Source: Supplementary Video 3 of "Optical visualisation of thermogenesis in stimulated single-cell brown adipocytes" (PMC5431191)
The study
The authors test a temperature-sensitive fluorescent dye in the endoplasmic reticulum of cultured brown adipocytes as a single-cell readout of heat production, and compare it with other measures of brown fat activity, including mitochondrial membrane potential.

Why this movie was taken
It is the membrane-potential measurement in WT-1 cells, an immortalised mouse brown preadipocyte line differentiated into adipocytes. Live cells were stained with JC-1 (the temperature dye is not present). Red is JC-1 aggregates, which form in polarised mitochondria; green is JC-1 monomers, which give green fluorescence in the cytosol when mitochondria are depolarised. The two channels are overlaid in a single panel. By the methods, isoproterenol (10 µM, a beta-adrenergic agonist) was added about 5 min after imaging began; the addition is not marked in the first or last frame. Confocal, 60x objective, medium at 25 °C at the start, one image per minute; the printed clock (h:min:s) runs from 00:00:00 to 01:59:00. Scale bar 20 µm.

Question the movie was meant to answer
Does mitochondrial membrane potential change in individual cells after isoproterenol, and if so, when and in which cells?

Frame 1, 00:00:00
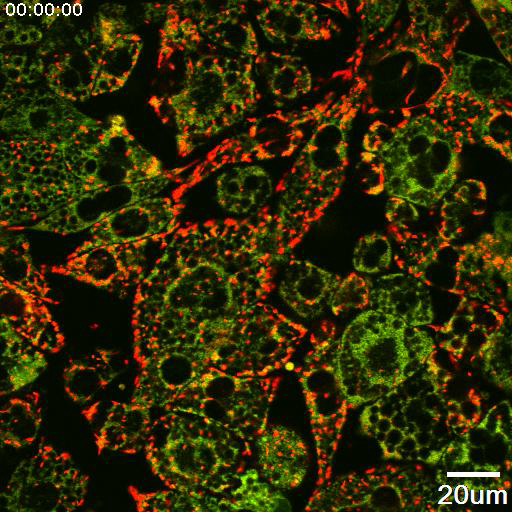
These are cultured brown adipocytes, cells that burn fat to make heat, and before isoproterenol they already differ in mitochondrial polarisation. Many are packed with lipid droplets, the small round voids that exclude JC-1, and cytoplasm with mitochondria is squeezed between them; some larger voids are probably nuclei. Slender cells with few droplets are probably less differentiated.

In brown fat generally, respiration pumps protons out of the mitochondrial matrix, and the resulting potential drives ATP synthesis. Beta-adrenergic stimulation raises cAMP and activates PKA, which triggers lipolysis; the freed fatty acids activate UCP1, letting protons leak back so that the energy is released as heat. Isoproterenol will test whether that leak outpaces the pumps enough to lower the potential, which should convert JC-1 aggregates to monomers.

At rest, most cells hold polarised mitochondria: aggregates form discrete grains and short rods, dense in the slender cells and along the edges of many large ones. Several rounded or droplet-rich cells show mostly monomer, with few aggregates. They may be less polarised, from basal uncoupling or poor health, but uneven dye loading could look similar. Each cell is therefore best compared with its own baseline, since one frame cannot separate these explanations.

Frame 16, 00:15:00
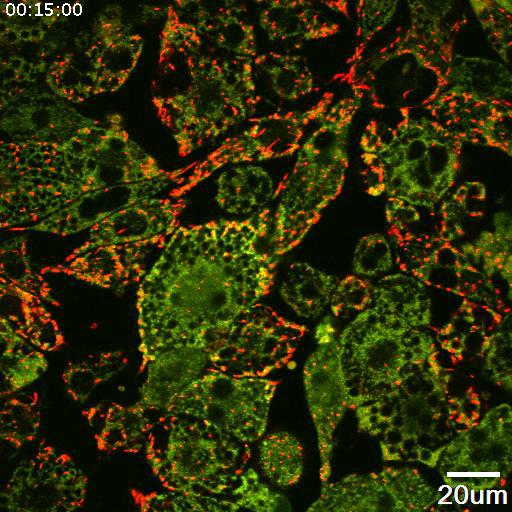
Individual adipocytes are now losing mitochondrial potential, one cell at a time. Little changes through 10 min, about 5 min after the scheduled isoproterenol addition. By 12 min, a small cell below the large central adipocyte and a spindle-shaped cell nearby have lost many aggregates and filled with diffuse monomer. By 15 min the large adipocyte and several others follow, though aggregate-monomer overlap at its edge suggests the change is incomplete.

The lag fits the time needed for PKA-driven lipolysis to supply fatty acids to UCP1, so proton leak probably now outpaces pumping. Fatty-acid overload or permeability-transition pore opening could look similar; recovery would argue against lasting damage. Monomer released from mitochondria also enters several large voids, supporting their identity as nuclei, while lipid droplets still exclude it.

A polygonal cell touching the large adipocyte keeps its aggregates, so responsiveness seems set within each cell, perhaps by receptor, lipolytic or UCP1 levels.

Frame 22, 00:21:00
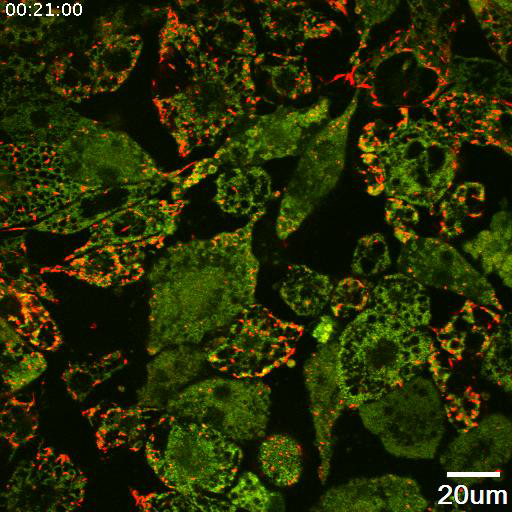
Depolarisation now becomes nearly complete in the cells already responding and starts in new ones. The large central adipocyte loses most of its aggregates by 18 min, the last along its margin. The long cell above it and the neighbouring spindle cell follow over several minutes, as does an elongated cell on the far side by about 20 min. This staggered timing suggests each cell crosses its own threshold, while the polygonal neighbour still keeps its aggregates.

Responding cells also change structure. The central and spindle cells draw in their edges and separate at about 17-18 min, leaving a thin process on the central cell. Its droplet voids fade, as do those of a droplet-rich cell beside the rounded cluster. The central cell's droplets are not consumed: in the brightfield view of this same cell (Supplementary Video 4) they crowd together and turn strongly refractile between about 13 and 19 min, as the cell draws in. The voids are therefore masked, probably because droplets leave the optical section or dye enters it. Small rings in the central cell could be rims around droplets or swollen mitochondria, which look like rings in other stimulated brown adipocytes [PMC3983686].

The shape change follows potential loss closely, so falling ATP or rising calcium may drive it, but it does not by itself separate UCP1 leak from injury; no cell has clearly repolarised.

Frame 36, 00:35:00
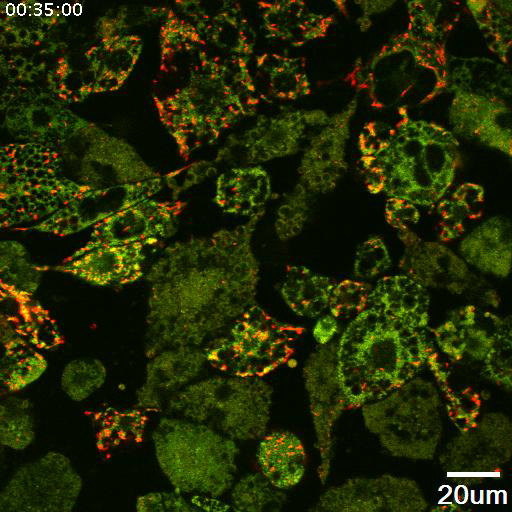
Depolarisation keeps spreading cell by cell, and no responder has recovered. Near the lower left, the large droplet-rich cell and two neighbours lose most of their aggregates by about 27 min. A small elongated cell holds its aggregates until 28 min, loses most by 30 min, then withdraws its extension and rounds up by 33 min. Its collapse therefore precedes rounding, perhaps because falling ATP or rising calcium disrupts its cytoskeleton. At 35 min, a tapered cell beside the dark gap is just starting, with monomer filling its nucleus while aggregates persist. The polygonal cell still resists.

Early responders now lose monomer too: the central and spindle cells dim while polarised cells stay bright, which argues against uniform bleaching. The movie does not show where the dye goes; it could cross a depolarised or leaky plasma membrane, pass into lipid, or bleach faster once diffuse. Ring-like outlines in the spindle cell, several micrometres wide, look too large for ordinary mitochondria and are more likely droplets or vacuoles.

Sustained collapse does not decide between UCP1 leak and injury, because isoproterenol is presumably still present. Other brown adipocytes depolarised for an hour with noradrenaline repolarised once it was washed out [PMC3983686].

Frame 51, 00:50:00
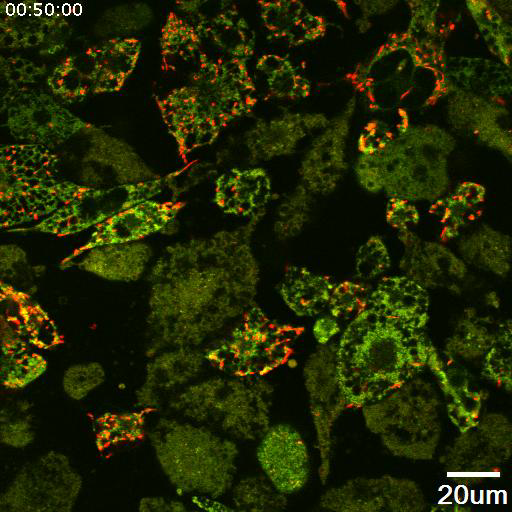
Depolarisation continues as separate, abrupt single-cell collapses. The tapered cell that was just starting at 35 min loses most aggregates by 38 min, withdraws its thin process by about 40 min, then dims. This repeats the order of collapse before retraction, while the slender cell pressed against it keeps its aggregates. A droplet-rich cell near the right edge loses most of its aggregates by about 38 min. The rounded cell with large voids becomes diffuse by 42 min, part of the cap beside it by 45 min, and a small round cell near the bottom only at 48-50 min.

The late starts but rapid finishes suggest cells differ mainly in when they cross a threshold. A self-reinforcing step is a guess: it could be fatty-acid-driven UCP1 leak, which depolarises other brown adipocytes within minutes [PMC3983686], or permeability-transition pore opening, and JC-1 reports neither. The large droplet-rich cell at lower right differs: with few aggregates, its monomer stays networked around droplets and its nucleus stays dark, so its mitochondria probably retain some potential. No collapsed cell recovers, and the polygonal cell still resists.

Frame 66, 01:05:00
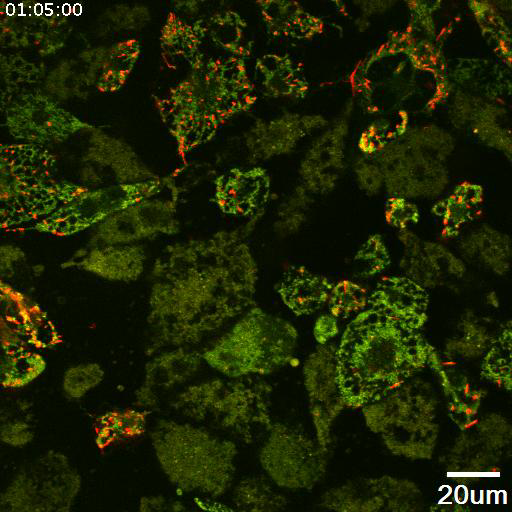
The polygonal neighbour of the central adipocyte finally depolarises, so its earlier "resistance" was only a long delay. Its aggregates persist through 55 min, monomer rises through the cytoplasm by 58 min, the last aggregates linger at the margin at 62 min, and almost none remain by 65 min. The slender cell beside the tapered one goes faster, between 52 and 55 min, then dims. Both broaden as their edges bulge outward, unlike the earlier retractions; this is probably swelling as failing ATP supply weakens ion pumping, though flattening or loss of tension is possible. Brightfield of the polygonal cell (Supplementary Video 4) shows its droplets gathering around the nucleus and turning refractile over the same minutes, as the central cell's did.

At upper left, what looked like one oval cell loses aggregates from one part by 55 min while the rest stays polarised to 65 min. These are probably two abutting cells, which would again place the trigger inside each cell.

No collapsed cell repolarises, and the recently collapsed round cell near the bottom loses monomer signal. With agonist presumably still present, lack of recovery does not argue against UCP1 uncoupling; swelling and dye loss are harder to explain by proton leak alone. Without an untreated control, isoproterenol cannot be separated from dye or light stress.

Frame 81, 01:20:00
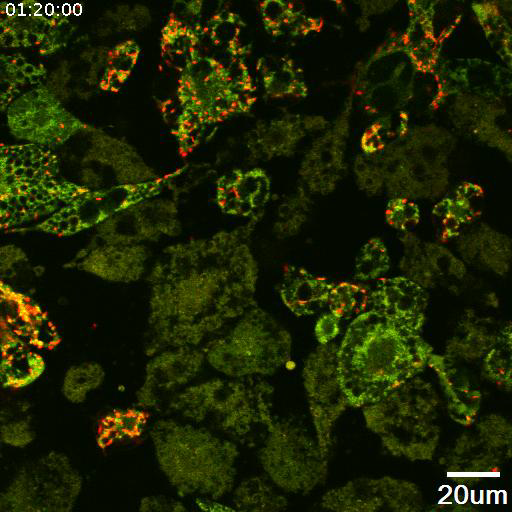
The polygonal cell now follows collapse with dye loss: its monomer signal, already falling at 65 min, settles at about half its peak by 72 min, while polarised cells stay bright. As in earlier responders, mitochondria fail first and dye retention later, which would fit a plasma membrane losing potential or integrity as a consequence, though JC-1 does not report this directly.

Few other cells newly collapse, perhaps because the most susceptible have already done so. The broad cell above the droplet-packed adipocytes on the left brightens and looks blurred by 80 min, but it keeps a thread-like monomer network, a darker nucleus and a few aggregates, so its mitochondria have not released their dye.

Surviving adipocytes show rounder aggregates and sharper droplets after about 75 min, and the large cell at upper right loses its aggregate-lined process. Mitochondrial fragmentation and retraction are possible, but these changes appear in many cells together, so a focus shift is the likelier cause; it cannot be read as droplet growth. No collapsed cell has recovered.

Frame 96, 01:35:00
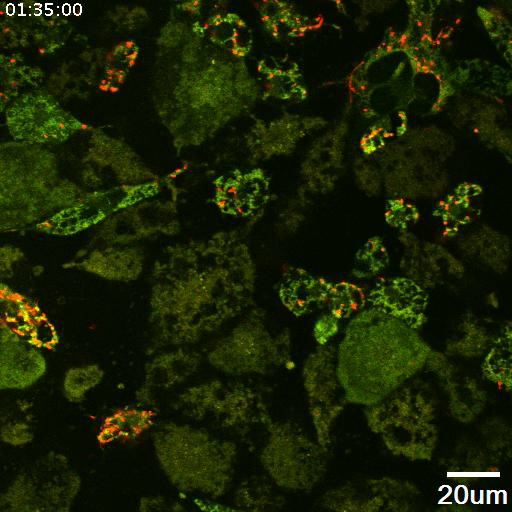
Several long-lasting cells now depolarise, so the earlier lull did not mean that only resistant cells remained. The large upper adipocyte fills with monomer at 82 min, loses most aggregates by 85 min, then dims and spreads at its edges; a small cell at its border stays polarised. The droplet-packed adipocyte on the left loses its network region by region between 85 and 92 min, its middle first; in other brown adipocytes depolarisation can also sweep across a single cell over minutes [PMC3983686]. The rounded cell at the left edge becomes diffuse between about 88 and 93 min. The large lower-right cell is slower: its dark nucleus fills gradually with monomer from about 80 min and matches the cytoplasm by 95 min, consistent with its having retained some potential.

The left adipocyte's droplet voids vanish while the elongated neighbour's stay sharp, so a field-wide focus shift is not enough. Complete lipolysis in minutes is unlikely; swelling that displaces droplets, or dye entering them, is more plausible. The broad cell directly above keeps its monomer network and some aggregates throughout, so contact with a collapsing cell does not trigger collapse.

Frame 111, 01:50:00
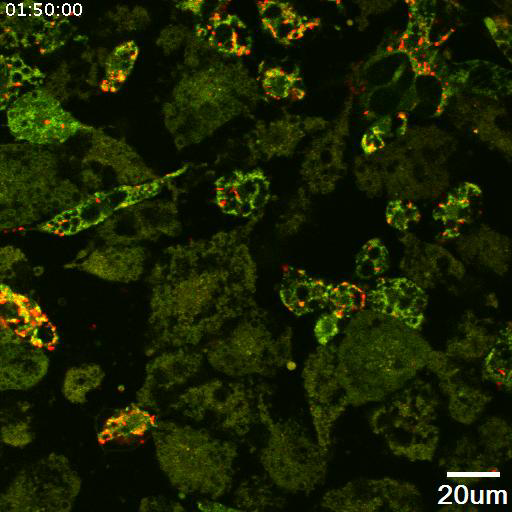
The latest cells to depolarise now lose their dye, while few others collapse. The large lower-right cell and the rounded cell at the left edge dim steadily from 95 to about 105 min, and the droplet-packed left adipocyte fades too, as polarised neighbours stay bright. This again puts dye loss downstream of mitochondrial failure. The large upper adipocyte looks smaller by 105 min, but most of the change comes in one step when focus shifts across the field at about 102-105 min, and its lower tip barely moves, so shrinkage is not established.

Faint round voids reappear in the left adipocyte by about 105 min, which argues that its droplets were hidden by dye or focus rather than consumed.

The small cell beside the upper adipocyte brightens from 102 min in monomer and aggregates alike, which fits refocusing or compaction better than depolarisation. The vacuole-rich upper-right cell shows fewer aggregates along one side, but that side also faded and returned earlier, so focus is the likely cause. The surviving part of the cap and a compact cell near it change more gradually: aggregates give way to monomer, and their aggregate-to-monomer ratio falls by about 15%. This could be slow partial depolarisation or faster bleaching of aggregates. No collapsed cell has recovered.

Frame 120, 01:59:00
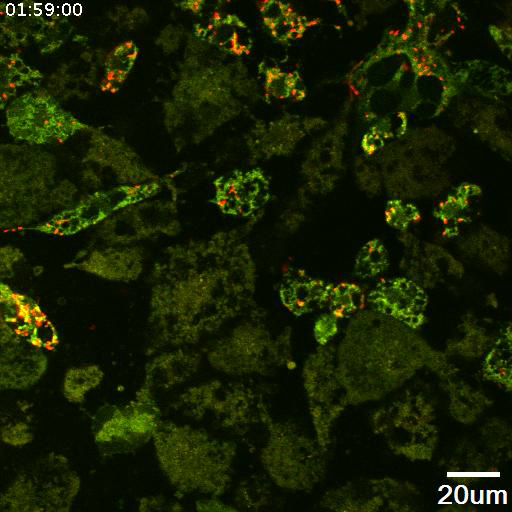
The clearest new event is another delayed collapse: the small, aggregate-rich cell near the lower left still looks well polarised at about 110 min, loses most aggregates between about 112 and 116 min, and is filled with diffuse monomer by 118-119 min. Faint monomer then extends beyond its former bright body, probably revealing thin or swollen cytoplasm, though leakage is possible. High aggregate signal therefore did not protect this cell from a rapid late failure.

The small cell beside the upper adipocyte keeps its aggregates, and the vacuole-rich cell again shows them along its thinned side, so neither collapses. The surviving cap continues its slow shift toward monomer without an abrupt loss.

Thus, potential falls in individual cells from about 12 min to nearly two hours, with no clear recovery, while some remain polarised. The earliest losses fit beta-adrenergic UCP1 activation. The late ones could be delayed responses or injury, and persistence alone does not decide: other brown adipocytes held depolarised for two hours had recovered fully a day later [PMC3983686]. Dye loss and swelling keep injury possible, but only untreated and UCP1-deficient controls, washout and a death marker could separate these causes.

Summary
Brown adipocytes can make heat when beta-adrenergic signalling drives PKA-dependent lipolysis, and the freed fatty acids activate UCP1 to let protons leak back into mitochondria. JC-1 reports the mitochondrial potential but not heat, lipolysis or UCP1 activity.

At 0 min most cells hold polarised mitochondria, though to differing degrees. Little changes through 10 min. A small cell and a spindle cell lose aggregates by 12-13 min, and the large central adipocyte loses most of its own by 18 min. Further cells collapse one at a time: the tapered cell by 38 min, the polygonal cell by 65 min, the large upper adipocyte by 85 min, the left and lower-right cells by about 92-95 min, and a small lower-left cell by 116 min. Most lose their aggregates within minutes and fill with diffuse monomer, although the aggregate-poor lower-right cell takes about 15 min; many later dim and retract or swell. No collapsed cell clearly recovers, while a minority stays polarised to 119 min. UCP1 leak may begin the process. Dye loss and swelling leave injury possible, but lack of recovery does not show it, because the agonist is presumably still present and other brown adipocytes repolarised only after noradrenaline was washed out [PMC3983686].

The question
The movie answers this partly. Mitochondrial potential clearly falls in individual cells, starting about 7 min after the scheduled addition and continuing for nearly two hours. The 0 and 21 min frames show the early responders, including the central and spindle cells. The 65 min frame shows the polygonal cell, 95 min the large upper, left and lower-right cells, and 119 min the small lower-left cell beside persistent survivors, such as the elongated cell on the left. Whether isoproterenol causes these losses is not settled: the addition is unmarked, the baseline is short, and untreated, vehicle, dye-and-light and UCP1-deficient controls are absent. The paper's other movies help only in part. WT-1 cells carrying the temperature dye instead of JC-1 also change one cell at a time after isoproterenol (Supplementary Video 1), so JC-1 is not needed for the staggered pattern, and human brown adipocytes given forskolin depolarise in the same way (Supplementary Video 6); both were stimulated and illuminated.

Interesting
Many survivors are small, compact cells, including the rounded central cell that showed few aggregates at the start, whereas many large, spread cells collapse. There are exceptions both ways, and cells toward one side of the field also tended to collapse earlier, so light, focus or agonist arrival could contribute. Survivors are not static: in all 15 that were outlined the aggregate-to-monomer ratio ends lower than it began, by 20-47% in seven. This could be a graded depolarisation or faster bleaching of aggregates. I am fairly confident of the drift but not its cause; unstimulated cells imaged identically would test it.

Droplet voids vanish as the droplet-rich lower-right cell collapses by 21 min, then reappear by 65 min as its dye fades. Its droplets were therefore probably masked rather than consumed. Brightfield of the central cell (Supplementary Video 4) shows the same principle directly: its droplets crowd together and turn refractile as potential falls, and are still there at 119 min. I am confident that wholesale lipid loss did not occur there; an independent lipid dye with z-stacks would test for smaller losses.

Touching cells often collapse tens of minutes apart, and collapse precedes dye loss and most shape change. This suggests a cell-intrinsic threshold, perhaps fatty-acid-driven UCP1 leak or pore opening followed by ATP failure. The order is well supported, the mechanism speculative; agonist washout, cyclosporin A, an ATP sensor and a membrane-impermeant death dye could test it.

